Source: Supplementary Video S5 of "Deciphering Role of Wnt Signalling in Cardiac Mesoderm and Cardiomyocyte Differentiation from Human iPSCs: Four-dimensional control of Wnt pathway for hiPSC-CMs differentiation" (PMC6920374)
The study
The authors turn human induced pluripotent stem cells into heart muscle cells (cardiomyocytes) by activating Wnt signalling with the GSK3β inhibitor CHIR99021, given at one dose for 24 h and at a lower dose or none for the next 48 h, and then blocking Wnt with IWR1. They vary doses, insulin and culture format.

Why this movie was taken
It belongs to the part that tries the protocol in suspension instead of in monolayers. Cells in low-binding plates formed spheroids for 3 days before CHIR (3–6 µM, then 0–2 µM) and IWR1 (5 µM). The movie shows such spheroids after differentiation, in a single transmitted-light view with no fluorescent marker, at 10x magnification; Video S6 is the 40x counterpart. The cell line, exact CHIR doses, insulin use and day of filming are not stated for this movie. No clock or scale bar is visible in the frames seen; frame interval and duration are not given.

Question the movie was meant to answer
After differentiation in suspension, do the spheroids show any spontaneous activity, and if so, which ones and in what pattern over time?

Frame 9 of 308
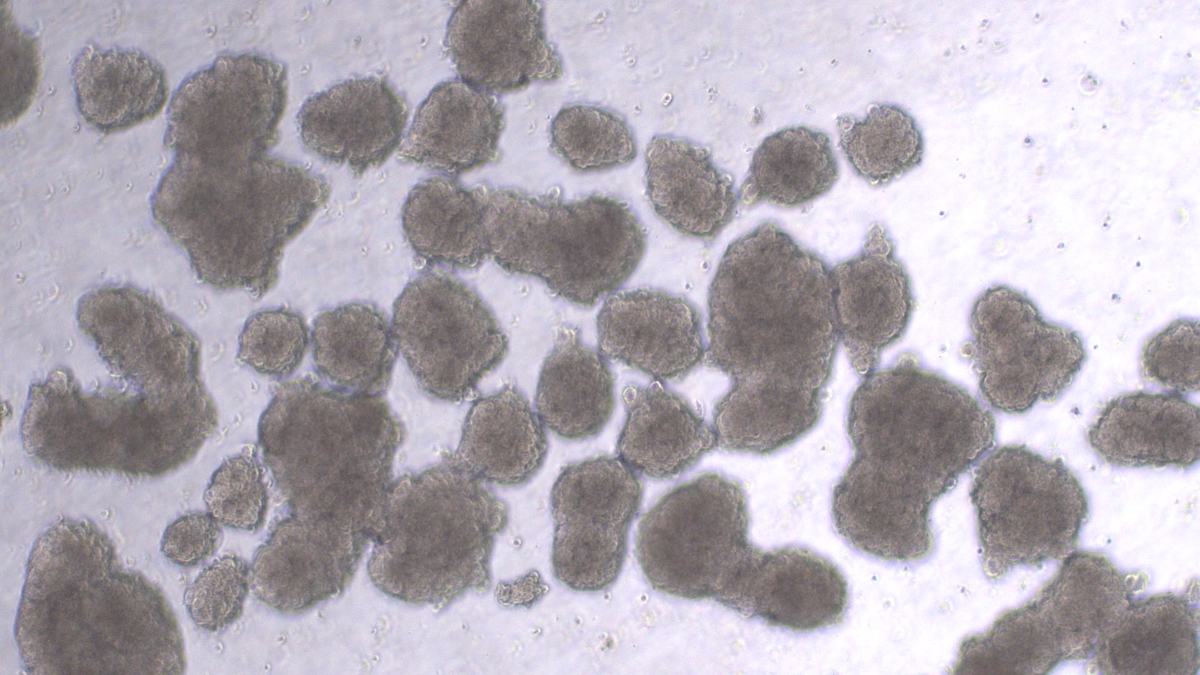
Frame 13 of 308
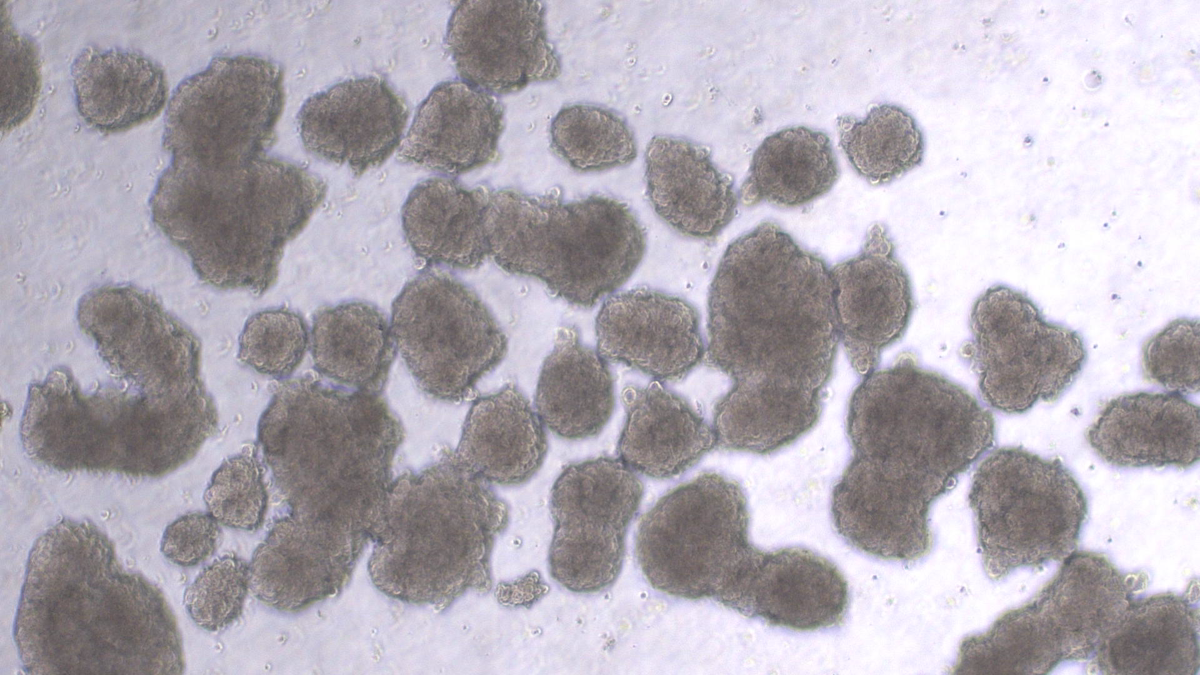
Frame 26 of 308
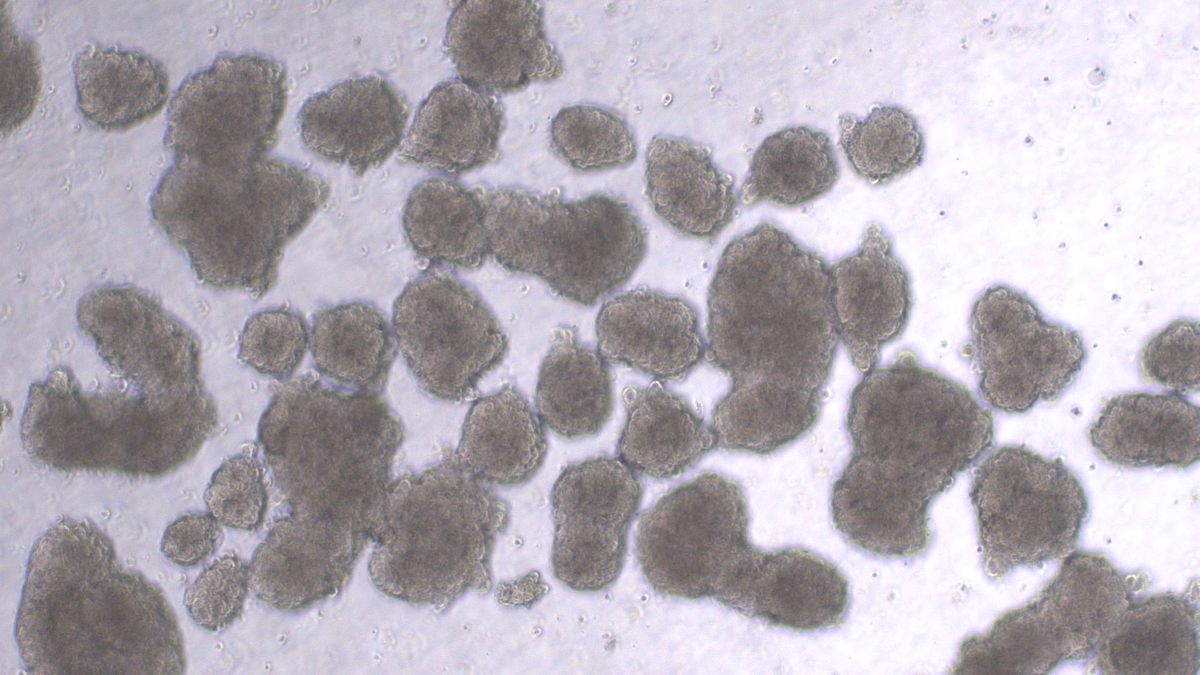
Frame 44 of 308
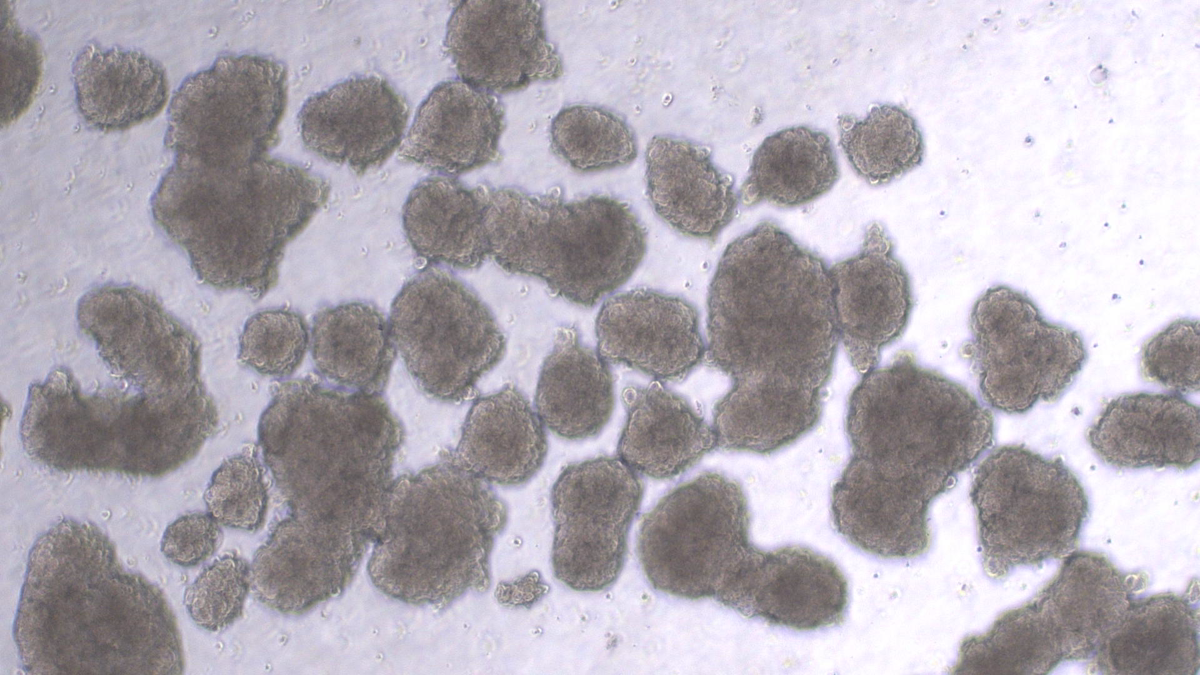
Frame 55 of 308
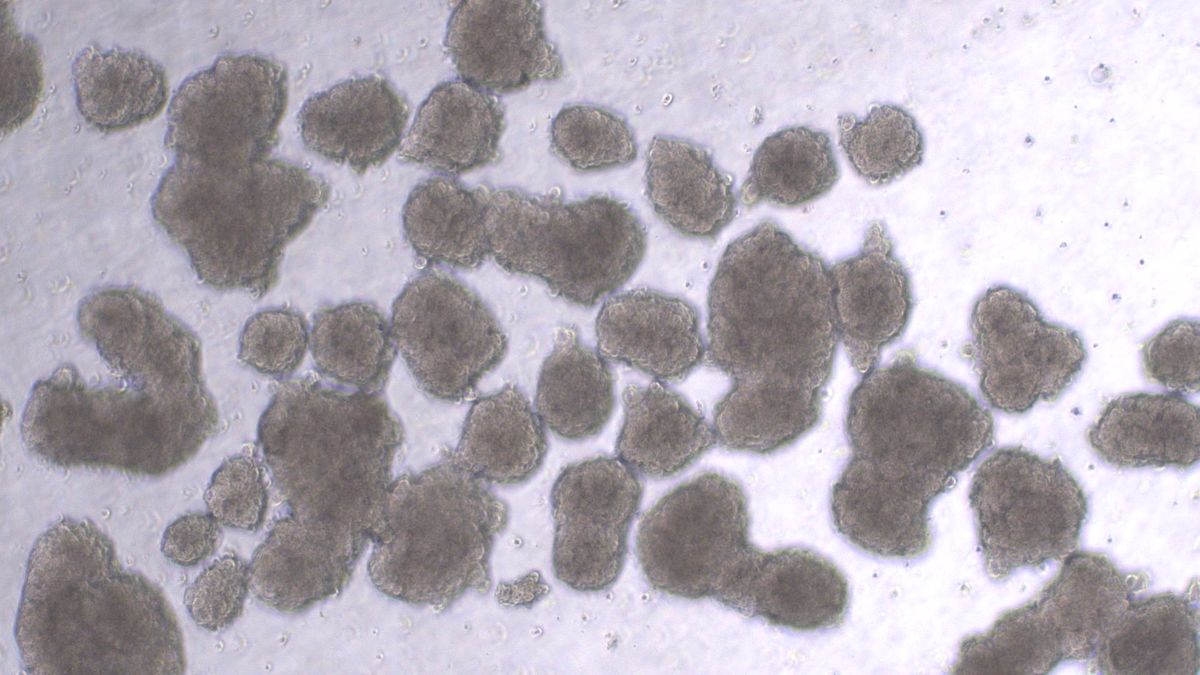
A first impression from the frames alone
Touching aggregates share an irregular rhythm, as if adhesion has joined them into one beating unit before they fuse in outline. The notes record this group shortening together from about frames 8, 35, 89, 189 and 267 and relaxing together. Its intervals are uneven (roughly 91 to 121 camera frames on the reconstructed scale), yet the members keep step, whereas bodies that do not touch drift past one another. Shared irregularity is stronger evidence of coupling than a shared mean rate. The outlines between members remain distinct. Gap-junction coupling across a young contact is the likely link. One active member pulling passive neighbours is the main alternative, especially for the smallest spheroid. The unevenness could also come from competing pacemakers within the joined group.

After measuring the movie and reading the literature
Touching heart-cell balls beat as one unit
In a dish of lab-grown human heart-cell balls, a two-lobed mass and one distinct ball pressed against it move in step, and the ball shortens within itself in all four well-resolved beats, but other balls beside them are not captured and the cause of the coupling was not tested.

What could not be tested comes first: a brightfield movie has no calcium, voltage, blocker or junction stain, so the proposed electrical link is inference.

Balls of heart muscle cells in suspension drift together and fuse. The first reader proposed that one group already beats as a unit, on a shared uneven rhythm, before its outlines merge. The shared beating holds for the fused mass and one distinct neighbour. The rest needs narrowing.

The movie drops frames, so I rebuilt time from background noise and from drifting debris. The mass contracts at frames 8, 35, 89, 189 and 267, as reported. Corrected intervals are about 116, 128, 108 and 96 camera frames. Whether this is more uneven than elsewhere is undecided: the debris clock and all five other-body clocks say yes, but on the noise clock the group is no worse than four other bodies. The later intervals shorten, which may be gradual speeding up.

In four of four resolved beats the two lobes move within a frame of each other and the neighbour follows 1.7-3.2 frames later. The neighbour has no beat of its own between these. It loses 0.5-1.2% of its area in every one, with its contact side nearly still and its far side moving almost 2 px toward the contact. A passive ball pulled by its contact would do the opposite. The shortening is significant along one axis only, so some tilt is possible.

Not every member shortens. The lower lobe expands by about 1% and swings in all four beats, so it may be carried. The smallest spheroid shows a marginal nudge and no strain. Of five bodies lying beside the group, none is clearly captured.

Video S6 shows a second group: three bodies with visible outlines beat together in four of four testable beats, at a regular 100-102 frames, and each deforms internally, while the body to the left does not keep that timing.

I favour gap-junction coupling because the cells express Cx43, but compression alone can synchronise cardiac spheroids.

The paper says only that suspended cells beat; Figure 5 and Supplemental Figure 5 show nothing on synchrony. Elsewhere this is established: two human stem-cell-derived clusters in contact adopt one rhythm and recover tighter rhythms when cut apart, and fused cardiac spheroids show synchronised action potentials within seven hours. The finding is real in its core and ordinary. What remains new is small: a strain pattern in one group, and neighbours that are not captured.

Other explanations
1) One active member pulls passive neighbours. For M3: against in 4 of 4 beats; tilt could mimic part; about 0.15. For M2: open, because it rotates and stretches; it may be swung by the junction zone. For s3: a passive nudge or nothing, about 0.85.
2) Mechanical triggering of an excitable M3 across the contact: not excluded; compression synchronises cardiac spheroid pairs; about 0.2.
3) Coincidence of similar periods: separated bodies C1 and P2 stay near each other over five beats, but with lags from -4 to +9 camera frames (SD 5.0) against SD 0.7 for M2-M3. Against this control: the fused pair P2-P1 also gives SD 4.0 from one undersampled beat, so lag SD alone discriminates less than it seems. About 0.04.
4) Whole-field shift or flow: still bodies show no beat-locked motion (st1 p=0.65, st2 p=0.29); below 0.02.
5) No real excess unevenness, only dropped frames and clock error or a gradual speeding up: about 0.45, because the noise clock puts M level with four other bodies.
6) Competing pacemakers cause the unevenness: not testable with five beats.

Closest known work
PMC8178324 (opened), nearest: two hES cardiomyocyte clusters pushed into contact shared one interval three days later, 2.49 +/- 0.379 s (CV about 15%), against 1.97 +/- 0.093 s for the large and 1.21 +/- 0.312 s for the small cluster before; after cutting apart the SDs fell to about 0.1 s. Same: touching clusters with a shared rhythm and larger absolute spread. Differs: deliberate contact and separation, no strain map in the passages read. Left as new: only the local strain pattern showing the second ball shortening itself, and uncaptured neighbours.
PMC5929561 (opened): cardiac spheroids fused into larger tissues showed synchronised action potentials within 7 h. Differs: moulds, stimulation, optical mapping.
PMC8313529 (opened): hiPSC-cardiomyocyte spheroid pairs between plates synchronise on compression, with some irregularity; supports the mechanical rival.
PMC5496874 and PMC7854667 (abstracts only): spheroid-built cardiac tissues.

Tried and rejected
Dense optical flow on half-size frames was too noisy outside textured bodies; an optical-flow strain map was speckled; per-body affine fits and local patches were used instead. Noise clock rejected before frame 90 because it saturates. Debris tracks 9 and 18 agree early but differ late; track 15 was unstable. P1 strain onset at frame 73 gives a 9-frame lag in a fused pair, showing how undersampled that stretch is; one script stopped part-way on S6 onsets and was rerun. My first draft treated the excess unevenness as shown; the noise-clock comparison does not support that, so it is now open.

